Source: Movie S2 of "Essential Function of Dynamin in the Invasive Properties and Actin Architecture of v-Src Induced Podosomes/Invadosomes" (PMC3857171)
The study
The authors use mouse embryonic fibroblasts transformed with v-Src, a constitutively active Src kinase, to test what the large GTPase dynamin does at invadosomes. These are actin-based adhesion structures that can group into small rings called rosettes. The study compares cells with and without dynamin and uses light to inactivate tagged dynamin.

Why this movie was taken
It is part of the basic description of tagged dynamin 2 in live cells, before dynamin is removed. According to the matching figure, the cells are SKO-v-Src-MEFs (no dynamin 1, dynamin 2 gene still intact). They express GFP-actin (actin) and dyn2-pTRFP (dynamin 2 fused to a red fluorescent protein). The caption says an invadosome ring is filmed. Three panels: left and middle are single channels in grey, right is the merge. Judging from the merge colours, left is GFP-actin (green) and middle is dyn2-pTRFP (red); the panels carry no labels. Stated rate 0.016 Hz, about one frame per minute; 56 frames. No printed clock or scale bar.

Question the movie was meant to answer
Where is dynamin 2 relative to actin in an invadosome ring, and how do the two signals and the ring change over time?

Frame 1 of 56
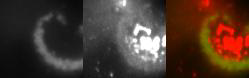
This v-Src-transformed fibroblast has already built an invadosome rosette on its adherent face: GFP-actin forms a thick, slightly beaded arc, probably many actin-rich units packed side by side. The arc is thin or broken at one end, where a separate actin patch sits, and it runs out of the field, so we cannot tell whether the ring is closed.

In other work, constitutively active Src phosphorylates scaffolds and actin regulators such as Tks5 and cortactin, driving Arp2/3-dependent branched actin assembly. The filaments turn over continually, and rosettes typically expand by assembling actin at the outer edge while losing it inside. Dynamin 2, best known for cutting endocytic vesicles from membrane, also binds cortactin and other actin regulators, so it could act on the membrane or the actin here.

Dyn2-pTRFP already forms a faint, diffuse band that broadly follows the actin arc, suggesting a modest pool at the invadosomes. Far stronger, saturated clumps and puncta lie inside the ring, where actin is low. These may be endocytic or internal membranes, or aggregates of expressed protein; the frame cannot distinguish them. The movie will test whether the faint band moves with the actin, and whether either protein leads, as the ring remodels.

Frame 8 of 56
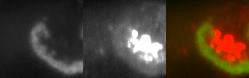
Over roughly seven minutes the rosette remodels unevenly. Its thin upper end and the neighbouring actin patch fade within the first minute or two, then GFP-actin builds up a thicker end that hooks inward. Loss followed by regrowth suggests that invadosome units disassemble and new ones assemble beside the survivors, although sliding or bending of the existing arc could contribute. Elsewhere the band shifts slightly outward at its left and lower sides while its interior stays actin-poor, consistent with assembly at the outer edge and loss behind.

The faint dyn2-pTRFP band still broadly follows the arc, most clearly along the lower side, but it is too diffuse to show which protein leads. The intense dynamin structures behave differently: they change shape, touch and gather into a more compact mass, while a large, blurred body passes close to them and is gone by the end. Such mobility fits internal membranes, probably partly above the adhesion plane, though moving aggregates remain possible. The actin band does not track these movements, so this pool seems separate from the rosette.

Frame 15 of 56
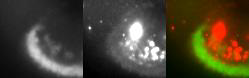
The rosette is expanding by building actin at its outer edge while leaving material behind inside. Over about seven minutes the GFP-actin band thickens, smooths and creeps outward on its left and lower-left side. The inward hook does not last: it thins and separates, and small actin patches, some of them pinched off the band's inner edge, persist inside the ring as the band moves away. They could be remnants of dismantled invadosome units or sites where actin is still being assembled; this interval does not decide. The band's brightness peaks about five minutes in and then eases together with the background, so focus or exposure contributes to the apparent gain and loss.

The broad, faint dyn2-pTRFP zone shifts outward with the actin, supporting a dynamin pool that accompanies the rosette, but its blurred edge shows no clear lead or lag. Inside, the compact dynamin mass breaks into puncta and one large round body, reversing the earlier gathering. Some puncta lie among the actin patches, possibly on membrane there, but the brightest bodies lack matching actin. Small mobile dynamin spots outside the ring suggest vesicle traffic.

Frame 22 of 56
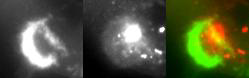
The rosette splits, and the surviving part reorganises into a smaller ring. The lower band thins about three minutes into the interval and has parted by about five. The detached segment then shrinks and is nearly gone two minutes later, so local disassembly outpaces assembly there. In other Src-transformed fibroblasts rosettes can divide into daughter rosettes, probably through polarised myosin II contraction (PMC5765046); here only one half survives in view, and pulling could have helped to break the band. The remaining crescent broadens outward and its cut end curls inward, although GFP-actin saturates, exaggerating its width.

The actin patches inside strengthen and join into a strand facing the crescent, so new assembly there is more likely than leftover debris. The strand meets the crescent's upper end and nearly closes a ring. Actin freed by the lost segment might feed this growth, but that is a guess.

The faint dyn2-pTRFP zone rounds up with the crescent. Where the lower band vanishes it drops by more than half, while it holds steady under the surviving arc, so this pool depends on, or shares the fate of, the local rosette. The cluster of bright bodies disperses, while the largest stays beside the strand; its glare makes their overlap weak evidence of recruitment.

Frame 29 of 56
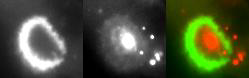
The rosette rebuilds itself into a nearly closed ring. Within two to three minutes the inner strand, already touching the crescent's upper end, thickens into a continuous beaded band. The strand then bows outward as the crescent's lower tip extends toward it. A thin, patchy junction bridges them about four minutes in and weakens again by the end. New invadosome units probably assemble along the strand and at the free tip. Meanwhile the actin-poor interior widens and the crescent narrows from within, so inner disassembly seems to outpace the slight outward advance on the left.

The faint dyn2-pTRFP zone elongates with the ring and reaches beneath the strand, consistent with a dynamin pool accompanying new actin, though glare contributes there. The largest dynamin body ends smaller and inside the ring, clear of the actin, so its earlier overlap with the strand was not stable recruitment. Its swelling on the way coincides with brightening of the whole dynamin image and is probably focus or exposure rather than growth. Its temporarily straight edge along the strand hints that dense actin confines it. One bright punctum lingers near the junction, but nothing shows that it helps closure.

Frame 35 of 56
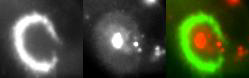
The rosette closes for only a minute or two, then reopens at its newest, thinnest junction. GFP-actin briefly joins the strand and the crescent's lower tip, then fades there, leaving a gap about three minutes into the interval. The gap widens as the strand shortens and thins, while the lower tip turns up toward it. Young invadosome units there probably turn over without replacement. On the opposite side, the thick band advances outward and its inner edge follows, so the interior widens. Growth and loss are polarised, and distant dynamin spots show no matching shift, arguing against simple drift.

The faint dyn2-pTRFP zone expands with that advancing side and dims along the failing strand and junction, although no sharp break appears in it and retreating glare from the large body may account for part of the dimming. It now resembles a disc spanning the ring and its interior, though out-of-focus light from the bright bodies may fill the middle. Bright puncta linger at the junction before and after it opens, which could mean membrane traffic there, but not that dynamin triggers disassembly. The large body shrinks and stays inside the ring, off the actin.

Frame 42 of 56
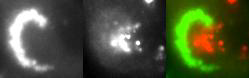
The rosette keeps opening: it dismantles its newer side while the opposite arc persists and advances slightly outward. The remaining upper strand disappears within about two minutes, leaving a blunt, thick GFP-actin end that later hooks inward. The lower tip lasts longer, then loses its upturn and thins over the final two to three minutes into a faint, beaded tail. That beading suggests patchy loss of individual invadosome units, with disassembly outpacing replacement there.

Dyn2-pTRFP forms a short, tubule-like streak near the retreating upper end, clear once most of the strand has gone; a bright spot then joins it, and a row of puncta lies there at the end. This could be a membrane tubule breaking up, perhaps by dynamin-driven scission, but clustered vesicles would look similar. Its timing gives no support to dynamin triggering actin loss. The large body fragments, favouring dynamic membranes over a rigid aggregate, though focus also varies. The faint zone drops to little more than half where the strand is lost, no more than about a minute behind the actin, and holds steady or rises under the persistent arc. So this pool follows the rosette as it is dismantled, even though a dim haze remains across the gap.

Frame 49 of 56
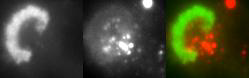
The rosette now shortens, then regrows both cut ends inward, becoming a more compact, deeply curved crescent. The beaded lower tail disassembles within about three to four minutes. The surviving end then stops retreating and builds a thick, blunt foot that turns into the ring, while the upper end extends its hook downward. New invadosome units are probably assembling at both tips, although bending of the arc could contribute; in other Src-transformed fibroblasts, myosin II contraction is thought to make rosettes concave (PMC5765046). The left side advances slightly outward. GFP-actin dims throughout the band at the end, and the background dims with it, so I would not read this as net loss.

The faint dyn2-pTRFP zone fades from the lost tail to about the level outside the ring, roughly a minute after the actin, and shifts with the advancing arc, its edge near the outer actin margin. It therefore gains and loses ground with the rosette. The bright dynamin mass compacts, then scatters into many puncta, again favouring mobile membranes. Some puncta reach the foot's inner edge, but one already lies near this end before it regrows, so neither recruitment by new actin nor a causal role is established.

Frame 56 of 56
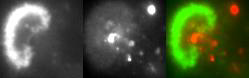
The rosette moves back toward closure, curling both free ends inward while its lower and outer margins expand. GFP-actin rebrightens within a minute, dims once more with the background and recovers, so these dips are probably focus or exposure. About four minutes in, the lower foot has turned upward, while faint actin patches extend the upper hook into the interior. In the last minute or two a thin, faint actin thread rises from the foot toward these patches and almost spans the opening, again tracing a new inner wall. New invadosome units probably assemble there, although bending could contribute; no thick wall closes the ring by the end.

Dyn2-pTRFP puncta at the foot's inner edge dim over about two minutes, yet a spot is there again as the foot turns up, so the movie neither ties dynamin to that growth nor excludes it. Other puncta gather into a compact body inside the ring, off the dense actin. Fainter puncta were already near where the upper actin patches appear, which permits a membrane link but does not show recruitment.

The faint zone still underlies the ring and its interior. Overall, this movie supports a diffuse dynamin pool that spreads where the rosette advances and fades where it is dismantled, within about a minute of the actin, plus mobile bright structures that do not follow actin.

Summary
An invadosome rosette persists by replacing its actin-rich units, so its shape follows the local balance of assembly and disassembly. In v-Src cells, other work links this to Src-driven branched actin. Here GFP-actin starts as an open arc that thickens and advances outward by about 14 min. The lower side thins at about 17 min and has parted by 19 min; the detached segment is nearly gone by 21 min. Actin patches inside meanwhile join into a strand that meets the surviving crescent, nearly closing a smaller ring by 28 min. It closes for a minute or two, reopens at the youngest junction at about 31 min and loses its newer side by 41 min. The last tail goes by about 45 min, after which both ends curl inward; at 55 min only a faint actin thread spans the opening. The far arc persists and advances throughout. A faint dyn2-pTRFP zone advances with it and fades where actin is lost, while bright dynamin bodies merge, fragment and scatter, mostly inside the ring.

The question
The movie answers this partly. Faint dyn2-pTRFP lies beneath the actin band and reaches into the interior, its edge near the outer actin margin (frames 29, 42 and 56). This pool follows the rosette both ways: it appears where the arc advances and falls by about 40 to 60% where the lower segment (frames 17 to 23), the strand (frames 33 to 38) and the tail (frames 37 to 45) are dismantled, while holding steady under persistent actin. How much truly fills the interior is unclear, because bright bodies shed out-of-focus light there; in other cells of this study dynamin forms a clearer annulus. The brightest bodies sit mostly in actin-poor space (frames 1, 15, 29) and change independently. At most sites dynamin arrives with actin or about a minute earlier, and it leaves up to about a minute later. Blur and actin saturation could produce such small offsets at this frame rate, so which protein leads is unresolved. Dynamin's function is not tested.

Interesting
The rosette is polarised and relocates: one arc advances for nearly an hour while the opposite side repeatedly fails, so the outer edge travels about half the ring's diameter. In other Src-transformed fibroblasts, dividing rosettes move more and degrade matrix along their path (PMC5765046). I am confident of the asymmetry, not its cause, which could be a local adhesion, matrix, contractility or Src-activity bias. Imaging a Src or myosin reporter over fluorescent matrix would test it.

New actin patches inside the ring join into a strand that rebuilds a wall (frames 15 to 29), and a fainter thread begins to do so again at the end, so the interior can still support assembly. I am fairly confident of the joining, less so of new assembly over sliding. Photoactivatable actin in the crescent, with an Arp2/3 marker, would separate recycled from newly recruited actin.

Bright dynamin bodies gather, break up and once form a tubule-like streak near a retreating end (by frame 42). The ring could enclose a zone of active membrane remodelling, perhaps because dense actin confines it. I hold this loosely, since expressed protein can aggregate. Membrane dye, clathrin and endosome markers under TIRF, plus electron microscopy of the same cell, would test it.

